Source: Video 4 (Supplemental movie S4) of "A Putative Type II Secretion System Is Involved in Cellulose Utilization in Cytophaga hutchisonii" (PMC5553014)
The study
The authors disrupt single genes of a putative type II protein secretion system in the soil bacterium Cytophaga hutchinsonii, which digests cellulose by contact and is known for gliding over surfaces. They compare mutants with wild type in growth, enzyme activity, surface proteins, adhesion and movement.

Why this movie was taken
It is one of four matching movies, one of wild type and one of each of three mutants. This one shows cells with a targeted insertion in chu_3199, predicted to encode the inner-membrane protein T2S-F. Glucose-grown cells were diluted in buffer, put on a glass slide, overlaid with 1% methylcellulose (viscous, to minimise random Brownian motion) and left 1 h at room temperature. Inverted phase contrast, no fluorescent marker; single panel. Images at 1 s intervals, 61 frames, so about 1 min if none were dropped. No scale bar or clock is visible.

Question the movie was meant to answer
Do individual cells of this mutant move, and if so, how?

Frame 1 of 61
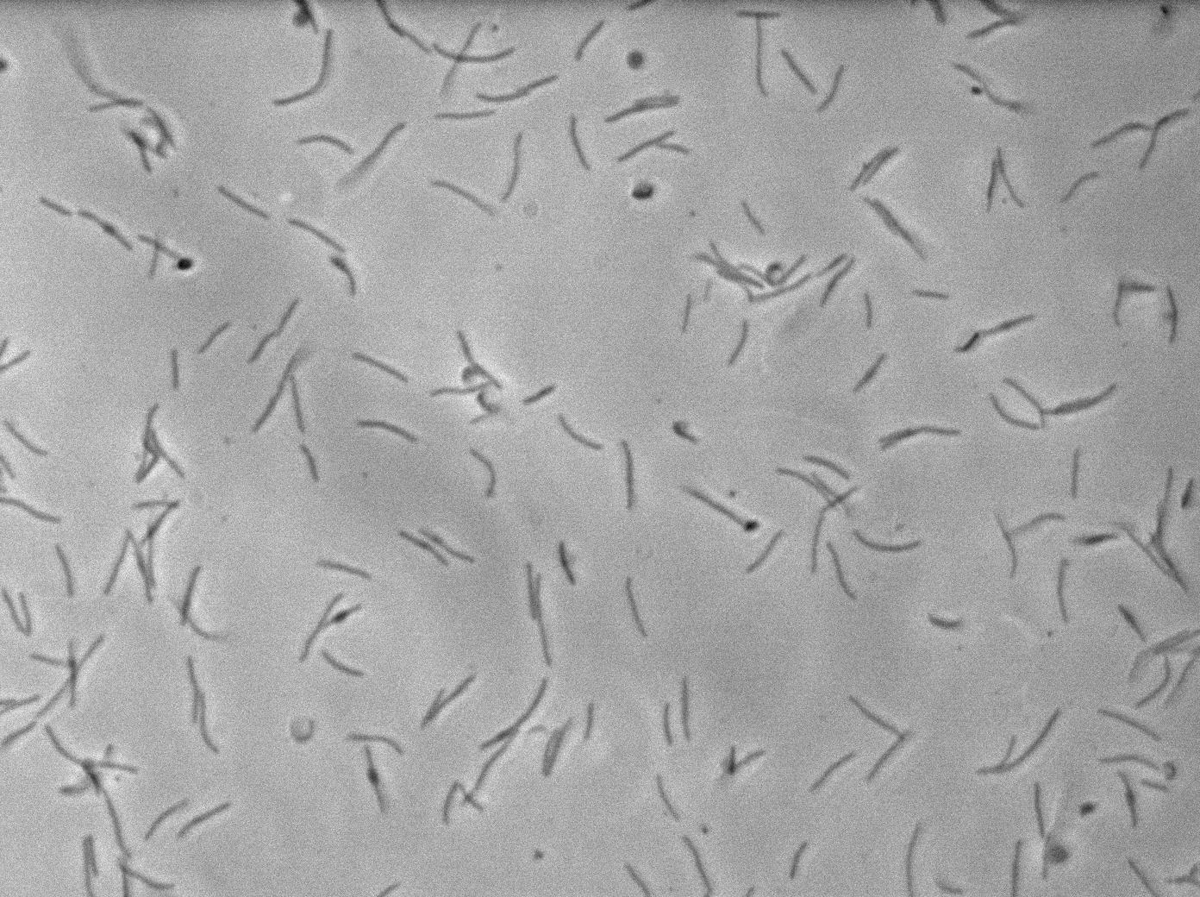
These are slender, flexible rods of *Cytophaga hutchinsonii*, a Bacteroidetes soil bacterium that digests cellulose by direct contact and moves over surfaces without flagella. In its relative *Flavobacterium johnsoniae*, envelope motors driven by the proton motive force carry surface adhesins along the cell, and adhesins gripping the substrate push the cell forward along its long axis; *C. hutchinsonii* probably uses related machinery. Those adhesins must first cross the envelope, in *F. johnsoniae* through the type IX system. The gene disrupted here encodes a predicted type II component, T2S-F; in other bacteria this inner-membrane platform protein helps couple a cytoplasmic ATPase to the pseudopilus that drives export across the outer membrane. The test is whether cells lacking it still glide, perhaps through altered surface proteins or adhesion.

After an hour on glass under methylcellulose, the mutants have settled mostly as single rods, with some touching end to end, lying side by side or crossing in small clusters. Most lie flat in the focal plane, while a few have one blurred end, probably tilted away from the glass. Many bend gently, consistent with a flexible envelope. Contact with glass does not prove firm adhesion, and one frame cannot reveal gliding; that would appear as sustained travel along a cell's own axis.

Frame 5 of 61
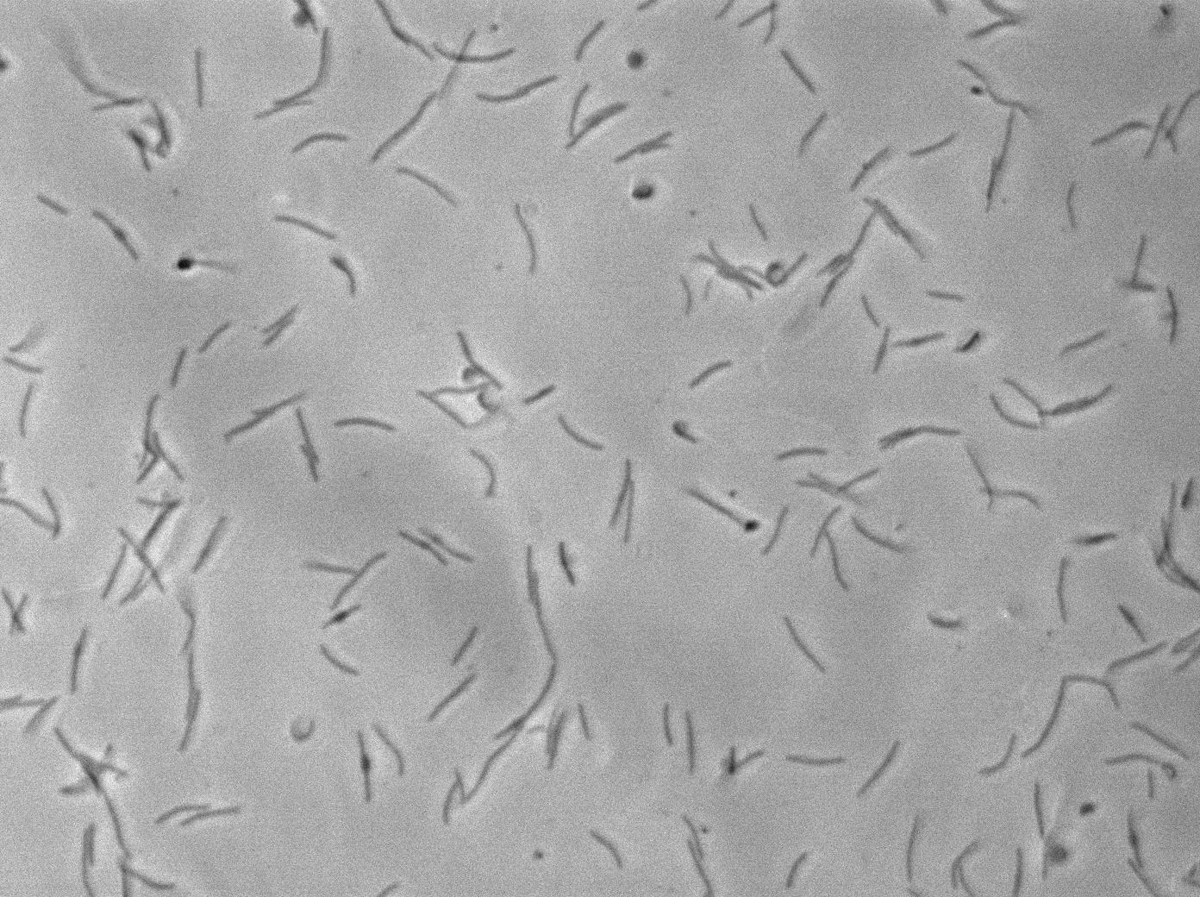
These T2S-F mutants are gliding. Within about four seconds many rods travel along their own long axes, some by roughly a body length. One cell advances into the central cluster, one leaves its partner in a side-by-side pair and moves away lengthwise, and another slides down until it overlaps the neighbour ahead.

The moving cells head in different directions while others between them, including a crossed pair, stay put. That argues against fluid flow or stage drift, and such persistent lengthwise travel is not what Brownian jitter would produce. Some rods also swing, one pivoting near one end, probably because adhesion there outlasts grip elsewhere.

The propulsive motor and enough surface adhesin therefore seem to work despite the disruption, consistent with adhesin export by another route, such as type IX. The stationary cells may be stuck, unengaged or inactive. Whether speed or the moving fraction is normal needs the wild-type movie.

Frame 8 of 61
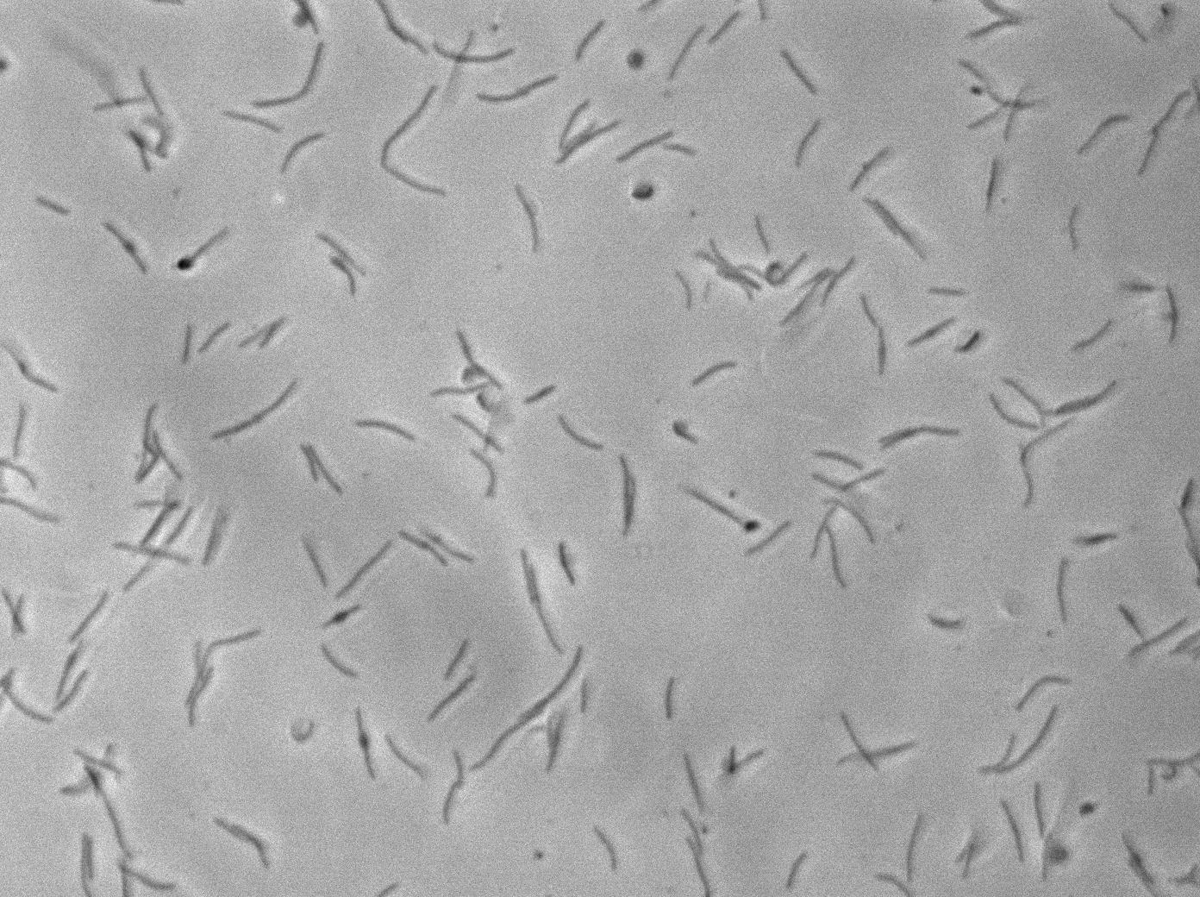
The T2S-F mutants keep gliding, some on one heading and others back and forth. One rod to the right of the central chain travels steadily along its axis in each one-second step, covering more than one and a half body lengths before crossing other cells. Near the top, by contrast, a short rod slides up by about half its length in the first second and back down, past its starting point, over the next two, while the straight rod beside it never moves. Its drive can therefore reverse within seconds; gliding *F. johnsoniae* cells also switch direction frequently (PMC9870892). Another rod slides out of the central cluster's edge until it overlaps the neighbour below. The long chain lower down comes apart as its members slide in different directions, so at least some of its links were contacts between independent cells, not a continuous filament.

Other rods pivot. In the left-hand chain the upper cell swings sideways while its lower end stays with its partner; its blurred free end comes into focus, probably settling nearer the glass. A rod in a T-shaped pair withdraws lengthwise, then swings steeply. Uneven adhesion along the body could explain both, with adhesins pulling where they grip and the free part turning. Several nearby rods remain still, again arguing against flow.

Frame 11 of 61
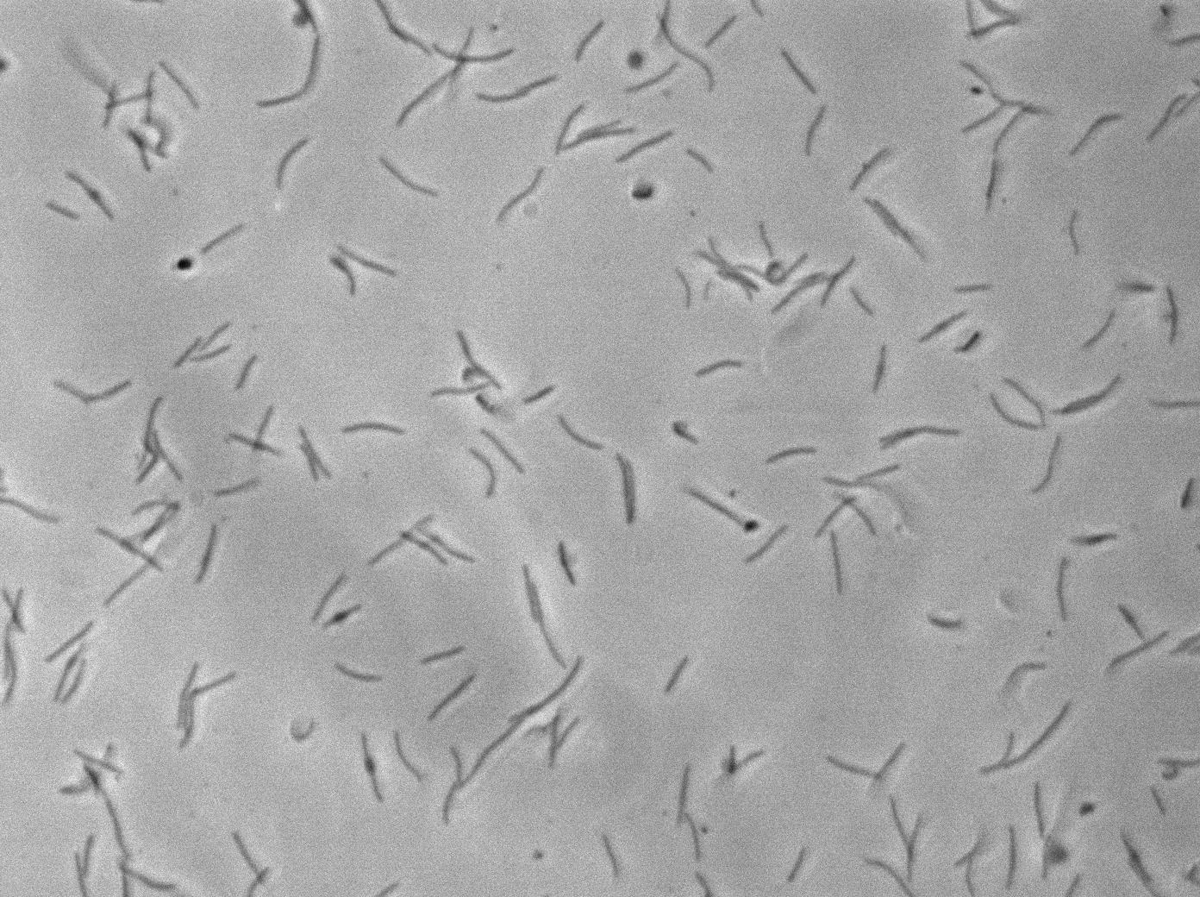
The T2S-F mutants keep gliding, and individual cells appear to switch between moving and resting within seconds. To the right of centre, the upper member of a bent pair pulls free and travels lengthwise for at least two body lengths in three seconds, reaching the field's edge while its partner stays behind. In the V-shaped pair near the top, by contrast, the upper cell slides away in the first second, then stops among crossing cells; perhaps its adhesins lost productive grip or its neighbours blocked it.

More apparent filaments prove to be separate or flexibly linked cells. One long arc left of centre folds at its midpoint, and one half slides across the other. A crossed group in the lower right also loses a member, so crossing does not lock cells in place.

Other rods mainly turn: one isolated cell swings progressively through roughly 50° with little net travel, possibly because adhesins pull unevenly along its body. Many neighbours remain fixed, so drift cannot explain these movements.

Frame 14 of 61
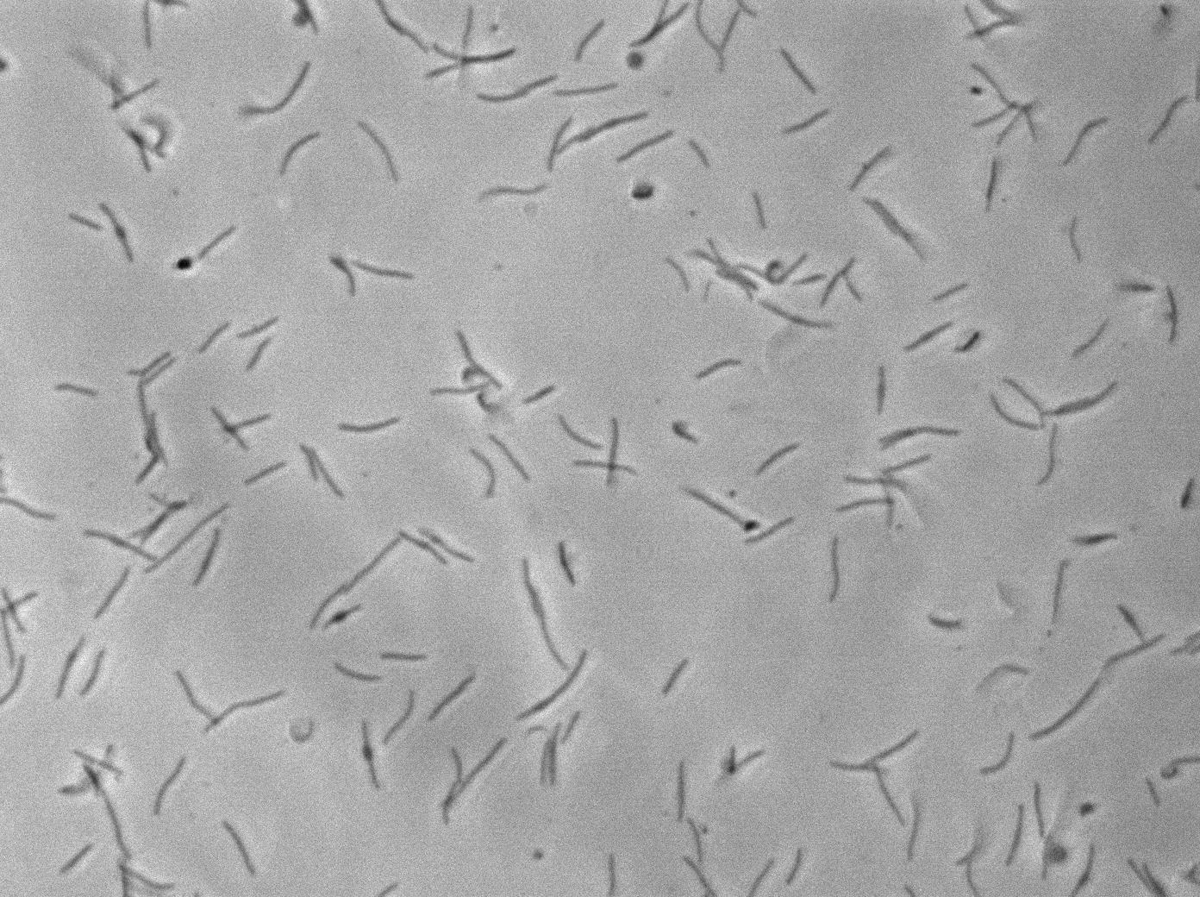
The T2S-F mutants continue to glide, and their engagements with neighbours look brief: cells join, slide past and separate within seconds, so mutual adhesion is apparently too weak to hold them against propulsion. In the long lower chain, one rod slides off the end of its stationary partner, opens a gap by the last second and comes to lie over the next cell. From a bundle on the lower left, another slips out lengthwise and travels clear. Nearby, two rods move in file in the same direction, each by about a body length.

Contact can also coincide with stopping. One rod slides out of the crossed group within a second, meets another cell end to end, then rests, perhaps blocked or disengaged. In the tight pair near the centre, one partner ends up across the other. Below centre-left, an isolated rod swings through roughly 60° while sliding up by about two-thirds of its length, so it turns as it glides, again suggesting uneven grip. Several other pairs do not move.

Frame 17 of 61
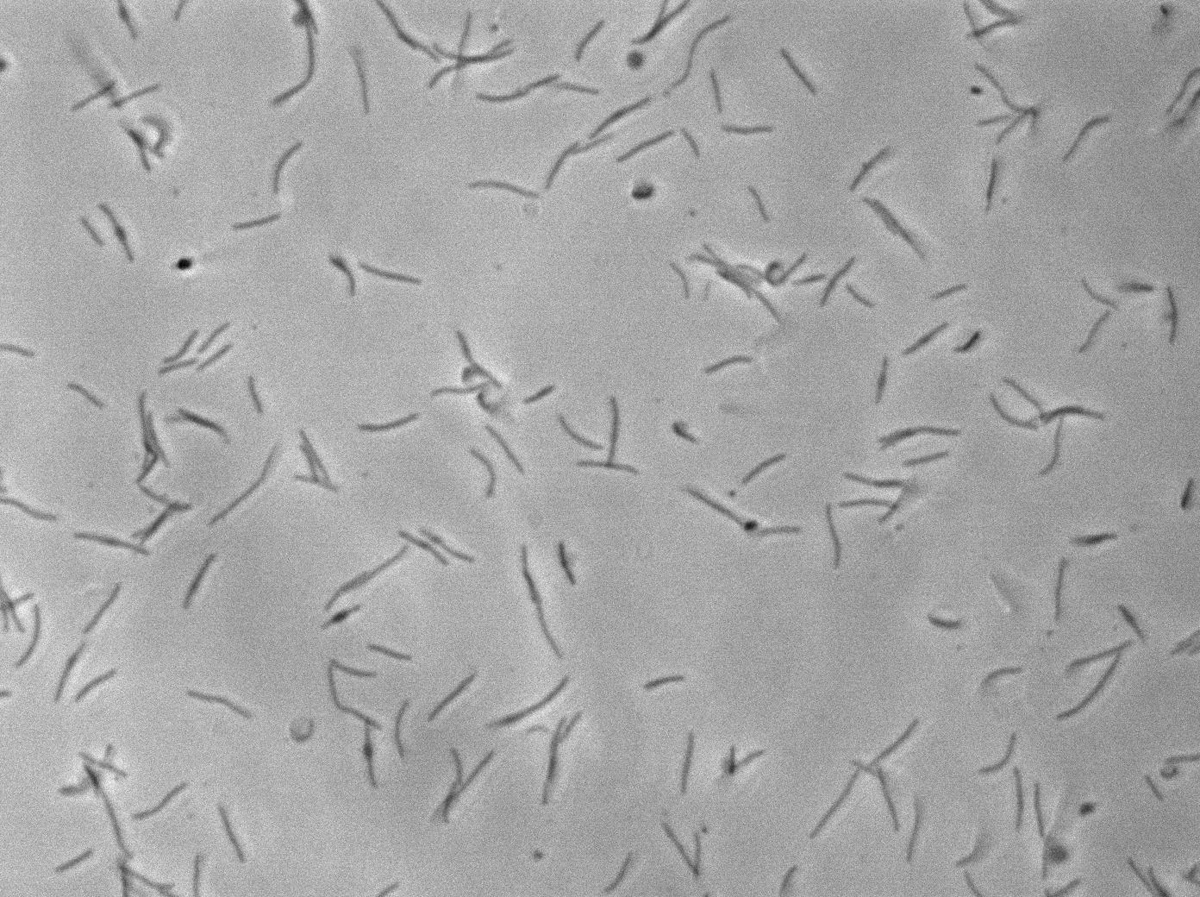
The T2S-F mutants are still gliding, in short runs that begin and end independently in neighbouring cells. A rod touching a dark particle left of the upper centre slides lengthwise away from it over two seconds, slowing, and rests once its tip meets a curved neighbour; the particle stays fixed, again ruling out drift. In the lower chain the order is reversed: one cell holds nearly still, then glides off in the final second. Intermittent adhesin engagement could produce such starts and stops.

Below the centre-left, one arm of a V-shaped pair leaves its partner, moving most of its length within a second while its trailing part swings into a nearly right-angled bend. It then meets two other cells. This is either one very flexible rod or two hinged cells, with grip probably strongest at the front.

Contacts also reorient cells: on the left, the two halves that crossed after the long arc folded swing nearly parallel within a second. A neighbouring rod glides into a side-by-side pair and ends across its lower tips.

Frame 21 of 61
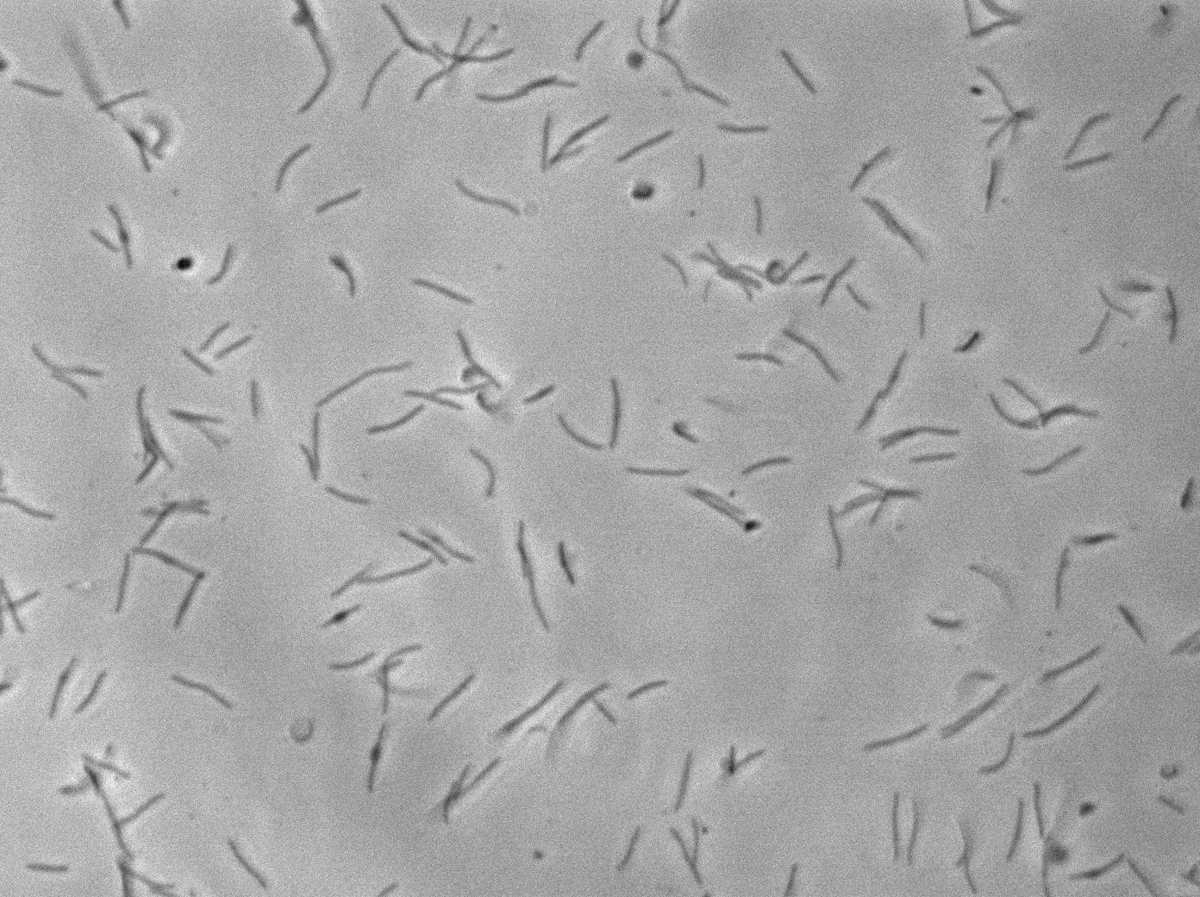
The T2S-F mutants are still gliding, and cell groups both break up and form. Left of centre, a long, gently bent rod (or two linked cells) travels up and to the right along its axis, slowly for two seconds and then about twice as fast. It passes over a small A-shaped group without stopping while its heading turns from steep to shallow, so contact does not hold it, though it may steer it. The group's crossbar cell then slides away. Such speed changes could reflect more adhesins gaining grip, although the movie cannot show them.

The sharply bent body noted below centre-left opens its bend over about three seconds without coming apart, which favours one very flexible rod over two hinged cells.

To the left, separate rods meet end to end and hold a zigzag for the final second. In the T-shaped pair near the centre, both cells move in the first second but in different directions: the crosspiece slides off along its own axis, while the upright backs away by about a third of its length and then rests, so each cell probably drives itself.

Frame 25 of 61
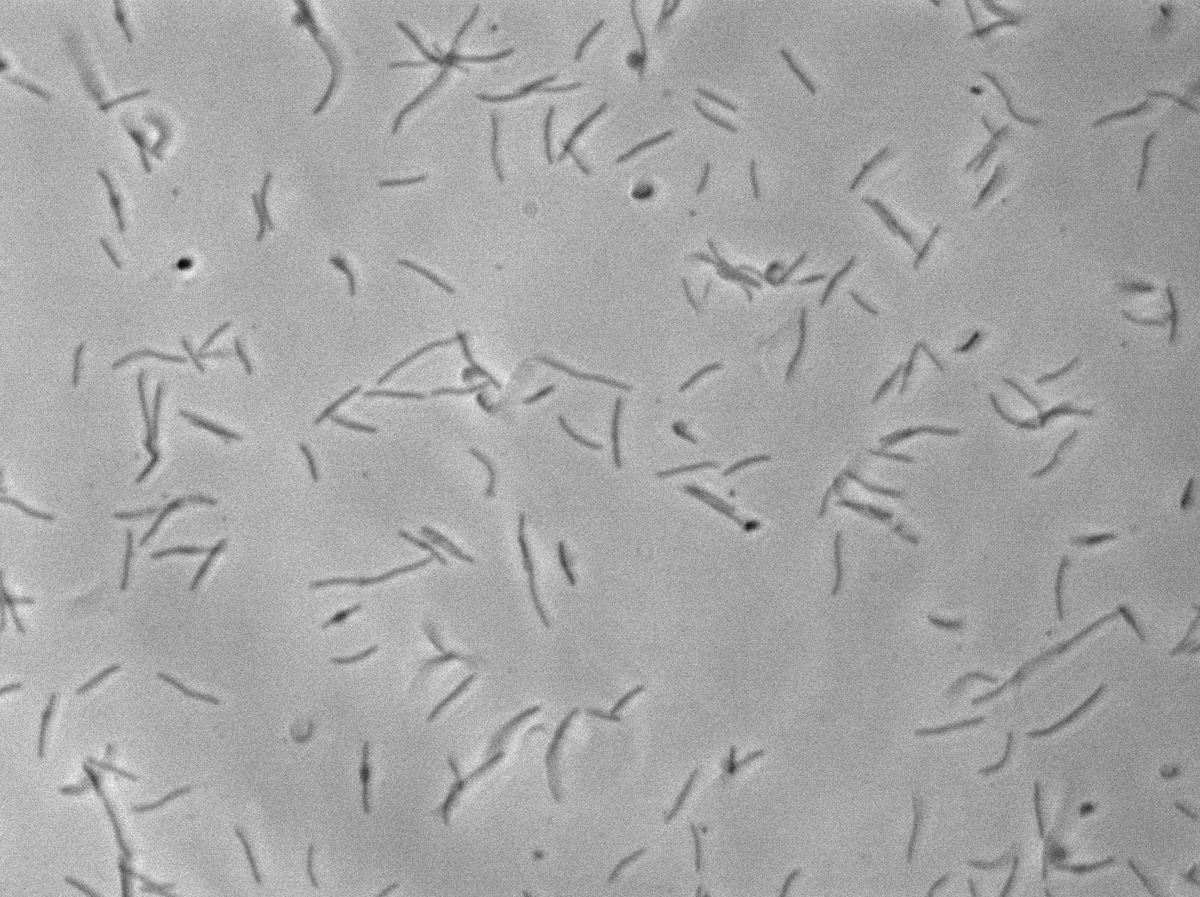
The T2S-F mutants keep gliding, and chance encounters between self-driven cells keep assembling and taking apart small groups. Left of centre, the long bent rod from the last note continues up and to the right until its tip reaches the next cluster. A cell behind it follows for about two seconds, then stops and lets a gap open, so following does not need a lasting link. Another rod glides in the opposite direction to form a V with this resting cell.

Just below, one rod slides along its axis for the whole interval, more than a body length, and ends alongside a crossed pair that stays put. Near the top, cells rearrange into a star that shares one contact point.

Grip on the glass can also fail. A small crossed group below this pair briefly touches a rod, then shifts sideways together and blurs, probably lifting from the surface. Its cells stay joined, so cell-cell contact there outlasts attachment to glass, qualifying my earlier view that such contacts are weak.

